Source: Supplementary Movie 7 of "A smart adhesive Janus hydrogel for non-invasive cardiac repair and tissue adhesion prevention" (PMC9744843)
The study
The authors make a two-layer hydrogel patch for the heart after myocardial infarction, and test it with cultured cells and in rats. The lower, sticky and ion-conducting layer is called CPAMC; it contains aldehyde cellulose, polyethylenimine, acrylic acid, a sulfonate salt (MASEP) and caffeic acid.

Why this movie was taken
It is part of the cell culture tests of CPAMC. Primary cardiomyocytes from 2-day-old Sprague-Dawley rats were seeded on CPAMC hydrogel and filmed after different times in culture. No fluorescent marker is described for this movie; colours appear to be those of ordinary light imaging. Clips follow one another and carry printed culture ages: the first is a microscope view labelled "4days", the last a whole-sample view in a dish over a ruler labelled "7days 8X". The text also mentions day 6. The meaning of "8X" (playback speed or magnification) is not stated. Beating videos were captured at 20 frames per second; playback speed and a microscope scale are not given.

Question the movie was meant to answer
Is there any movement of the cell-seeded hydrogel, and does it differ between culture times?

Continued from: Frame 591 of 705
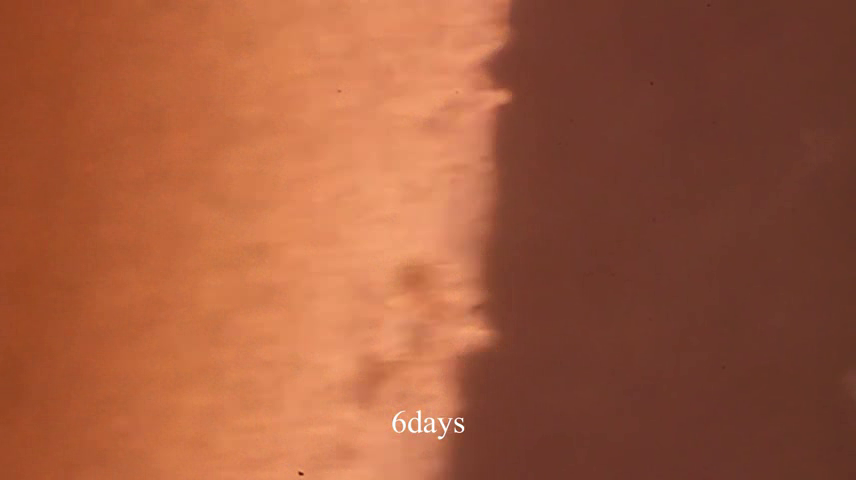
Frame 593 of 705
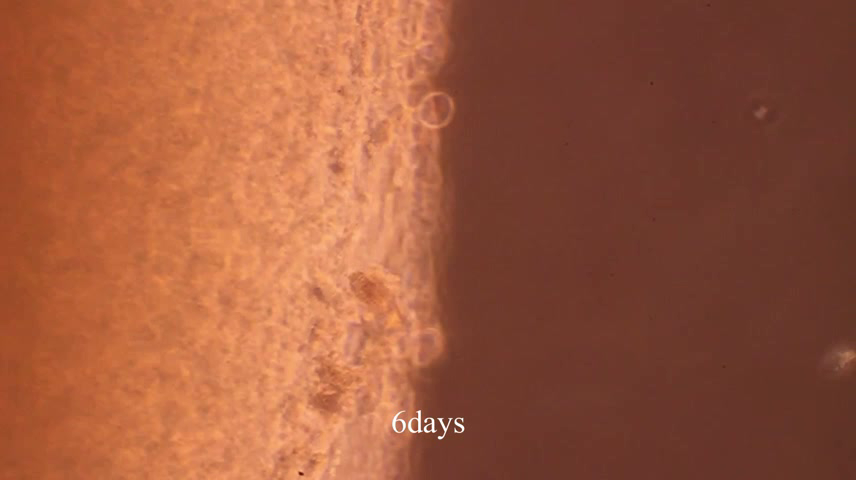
The attached cardiomyocytes have probably brought their fifth contraction to near its full strength, confirming the pull that began around frame 591. In two frames the round body travels inward by roughly three to four of its own widths, and the margin changes from smeared to sharp, so the gel has almost stopped, close to the depth of earlier peaks. The denser patch, which was already moving, travels less, so the round-body end catches up, again leaving any conduction delay too brief to separate from camera readout.

This near-peak comes about 59 frames after the last, supporting a regular rhythm with one early beat. If playback is real time at 20 frames per second, that is roughly 20 pulls per minute, and an upstroke of 0.1 to 0.2 seconds would suit cardiac shortening.

Two particles in the medium also sweep inward, but slant the opposite way along the edge from the gel, as fluid drawn after the withdrawing margin might. External disturbance is still not formally excluded.

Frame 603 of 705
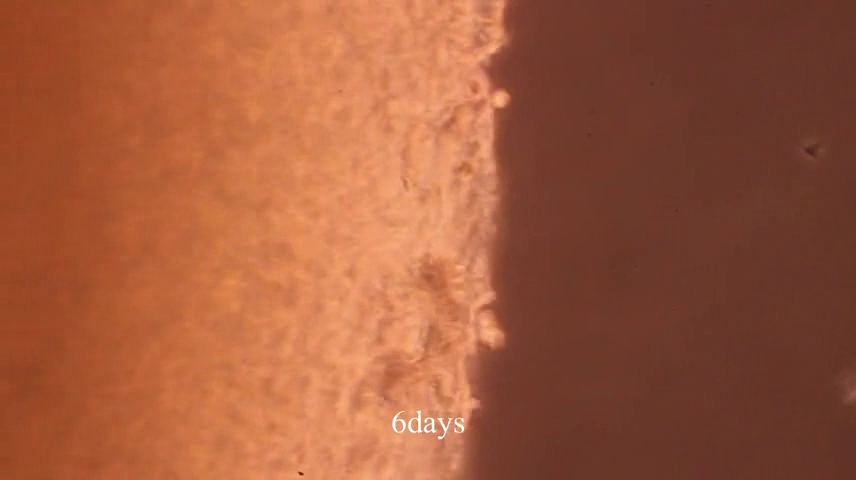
The attached cardiomyocytes probably hold their fifth contraction briefly and then relax, letting the stretched gel pull itself back. The margin barely moves from frame 593 through 597, so the near-peak I described was the peak itself. By frame 600 the gel has regained over a third of the distance and is still smeared by its speed, it passes halfway at about frame 601, and by frame 603 it has regained more than four fifths and sharpened. The round body, lobed clump and denser patch each travel outward by three to four round-body widths, so the gel again recoils as one piece. The round body also changes from a ring to a compact bright spot while the denser patch blurs, reversing the shift in depth.

In cardiomyocytes, relaxation follows calcium removal, mainly back into the sarcoplasmic reticulum, after which cross-bridges let go. That could account for the hold, with gel elasticity driving the return. The particles in the medium are swept outward but slant opposite to the gel, as displaced fluid would carry them.

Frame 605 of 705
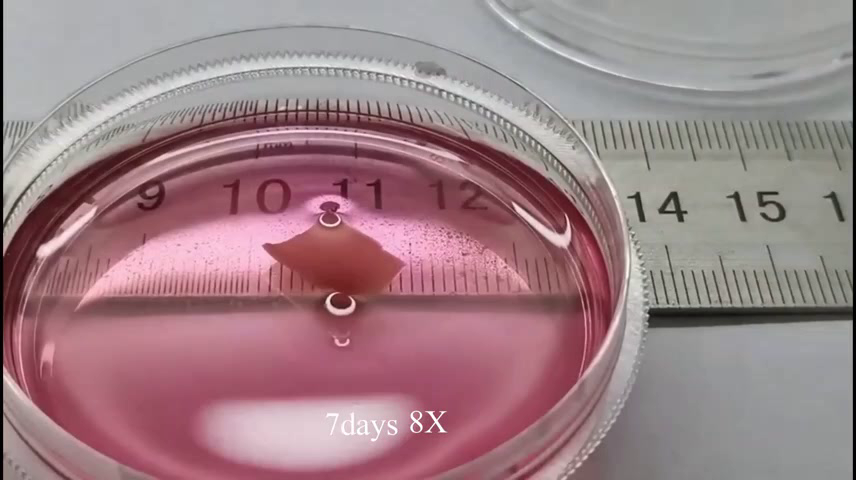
The cardiomyocyte-seeded gel is now seven days old, and the film has cut from a microscopic margin to the whole sheet in a dish of medium, so the change in scale is not a cell response. The fifth day 6 recoil is cut off before its slow tail. The sheet spans roughly 1.3 cm against the ruler, and it looks gently curved with raised or pointed corners. That could reflect sustained cell tension, but also how the gel was cut or swelled. Bubbles or menisci seem to touch two of its edges.

Visible bending here would need a large fraction of the attached cells to shorten nearly together, a much stricter test of coupling than a local margin twitch. No movement can be judged yet. The corners can be followed against the ruler and dish, though surface tension or fluid flow could also move a loose sheet. If "8X" means faster playback, any rhythm would look quicker than it was.

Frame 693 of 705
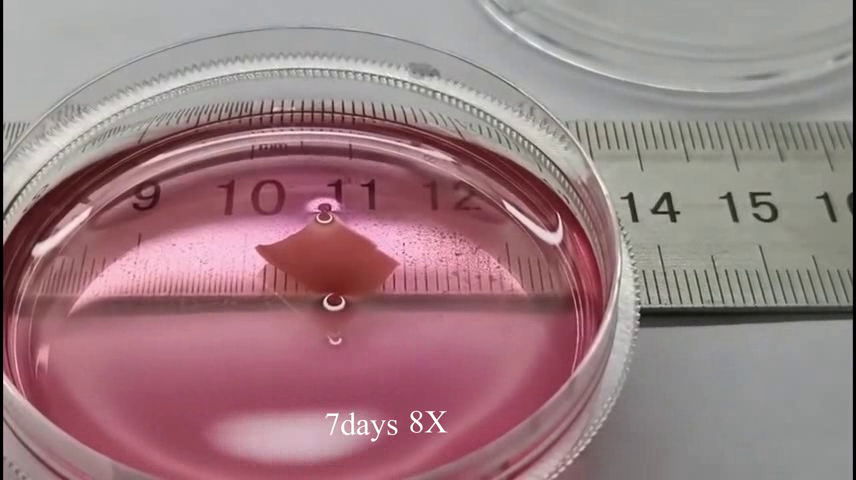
The day 7 sheet bends repeatedly and abruptly, as it would if cardiomyocytes over much of it shortened together and then relaxed. It is already bent at frames 605 to 607 and flattens by 609, then bends again at frames 617, 629, 645, 653 and 681, recovering by the next sampled moment each time. In every event the corner nearest the lower ruler numbers jumps inward and lifts by about 0.2 to 0.4 mm, while the opposite corner stays put, so the tip-to-tip distance shortens by 1 to 2 per cent. The lower edge also lifts beside its bubble, whose bright meniscus widens, probably because the moving gel disturbs the liquid surface.

These jumps stand out from the slow sideways shift shared by the dish, ruler and sheet, which is camera drift. A thin gel pulled mainly on one face should curl much like this, the freer corner moving most. Between bends the shape barely changes, so the flatter form is the resting one. If "8X" means faster playback, bends only two or three frames long would match the duration of the day 6 twitches, but some may fall between sampled moments. Surface tension or small knocks are not excluded, though they would have to repeat the same local change six times.

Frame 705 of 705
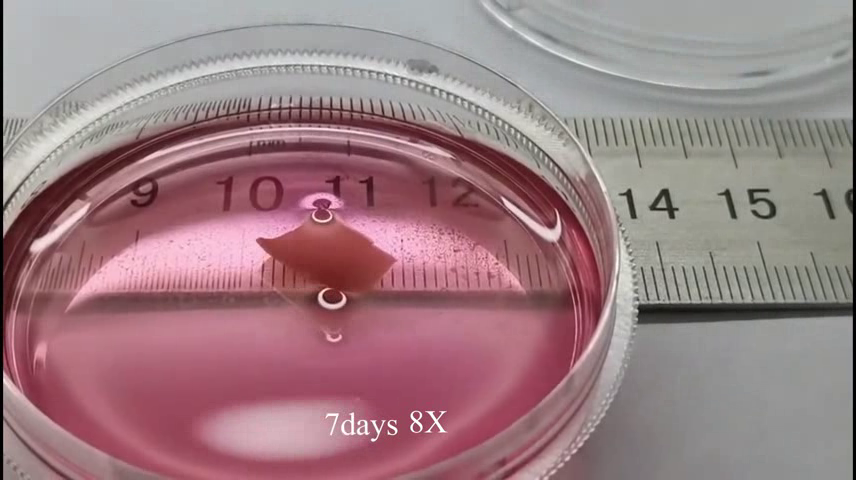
The day 7 sheet twitches once more, with its largest bend yet, as many of its cardiomyocytes probably contract together again. A weaker jump of the corner nearest the lower ruler numbers appears at frame 695, perhaps a bend caught partway, and the outline is then steady from 697 through 703. By frame 705 that corner has moved inward and lifted by roughly half a millimetre, the lower edge has risen beside its bubble, and the tip-to-tip distance is about 3 per cent shorter. The opposite corner, the dish and the ruler move much less, so the camera does not explain the new shape.

The bright rings around both bubbles widen, as in the earlier bends, probably because the moving gel disturbs the liquid surface, although surface tension could add to the pull. The shape resembles frame 605, the bent state in which this clip began.

The film ends before this recoil, but earlier bends at day 7 all reversed, so repeated whole-sheet contraction is now likely. The cause stays inferred, because no cell is seen shortening, and different fields, scales and perhaps playback speeds prevent ranking force by culture age.

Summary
Neonatal cardiomyocytes beat spontaneously: depolarisation raises calcium, myofibrils shorten, and adhesions pull on the substrate. A soft gel should therefore move when enough attached cells contract together, then recoil as they relax. That is probably what this movie shows at every age, although no individual cell visibly shortens. At day 4 (frames 1–139) the gel margin is caught recoiling from one stroke and then makes two more, peaking near frames 63 and 110, each about half a bright-body width toward the medium. At day 5 (141–363) it makes fifteen small strokes, one every 15 or so frames, each about a sixth of the ringed body's width. At day 6 (365–603) it makes five abrupt inward pulls of four to five round-body widths, peaking near frames 381, 435, 494, 535 and 595. Each has a fast onset and brief hold; the first four recoils end in a slow tail, and the fifth is cut off. At day 7 (605–705) the whole sheet, about 1.3 cm across, bends briefly at least seven times, at frames 605–607, 617, 629, 645, 653, 681 and 705, one corner lifting and the tips drawing 1 to 3 per cent closer.

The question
The movie answers the first part: the gel moves repeatedly and reversibly in all four clips. Optical specks stay fixed in the microscope views, and at day 7 the bends remain after the dish's drift is allowed for.

The movement also differs between clips: slow strokes at day 4, small fast ones at day 5, large slow ones at day 6, whole-sheet bending at day 7. Whether culture age causes this is unresolved, because each clip shows another place, day 7 another scale, and playback speed is unknown. In the authors' calcium movie at day 7, cells on CPAMC flash about 15 times in some 250 movie frames, against about seven in a similar stretch on the gel labelled CPAM and once on that labelled CPA, so excitable cells are active on this gel. Without a cell-free gel or a contraction blocker, cell-driven beating is likely but unproven.

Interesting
First, the day 6 pulls keep nearly the same size although their peaks lie about 55, 59, 41 and 59 frames apart. Day 4 has similar spacing, about 60 and 48 frames, while day 5 is regular and three to four times faster. Much the same coupled cells may answer an irregular pacemaker all-or-none. I am confident of the pattern, less of the cause. Calcium imaging with gap-junction block, on conducting and non-conducting gels, would test it.

Second, the stroke changes direction with place: the margin goes outward at day 4, inward then past rest at day 5, and inward with a shift in depth at day 6, where the round body defocuses while the denser patch sharpens (frame 434). Cells concentrated on one face could bend the gel, and the corner lifting at day 7 might be the same effect at larger scale. I am fairly sure of the movements, unsure of the cause. Side-view imaging and sectioning for sarcomeric actinin would test it.

Third, each fully shown day 6 recoil slows into a tail (frames 389–402, 443–458). This could be gel viscoelasticity or slow calcium removal, and I cannot separate them. Simultaneous calcium and displacement recording, plus gel rheology, would.

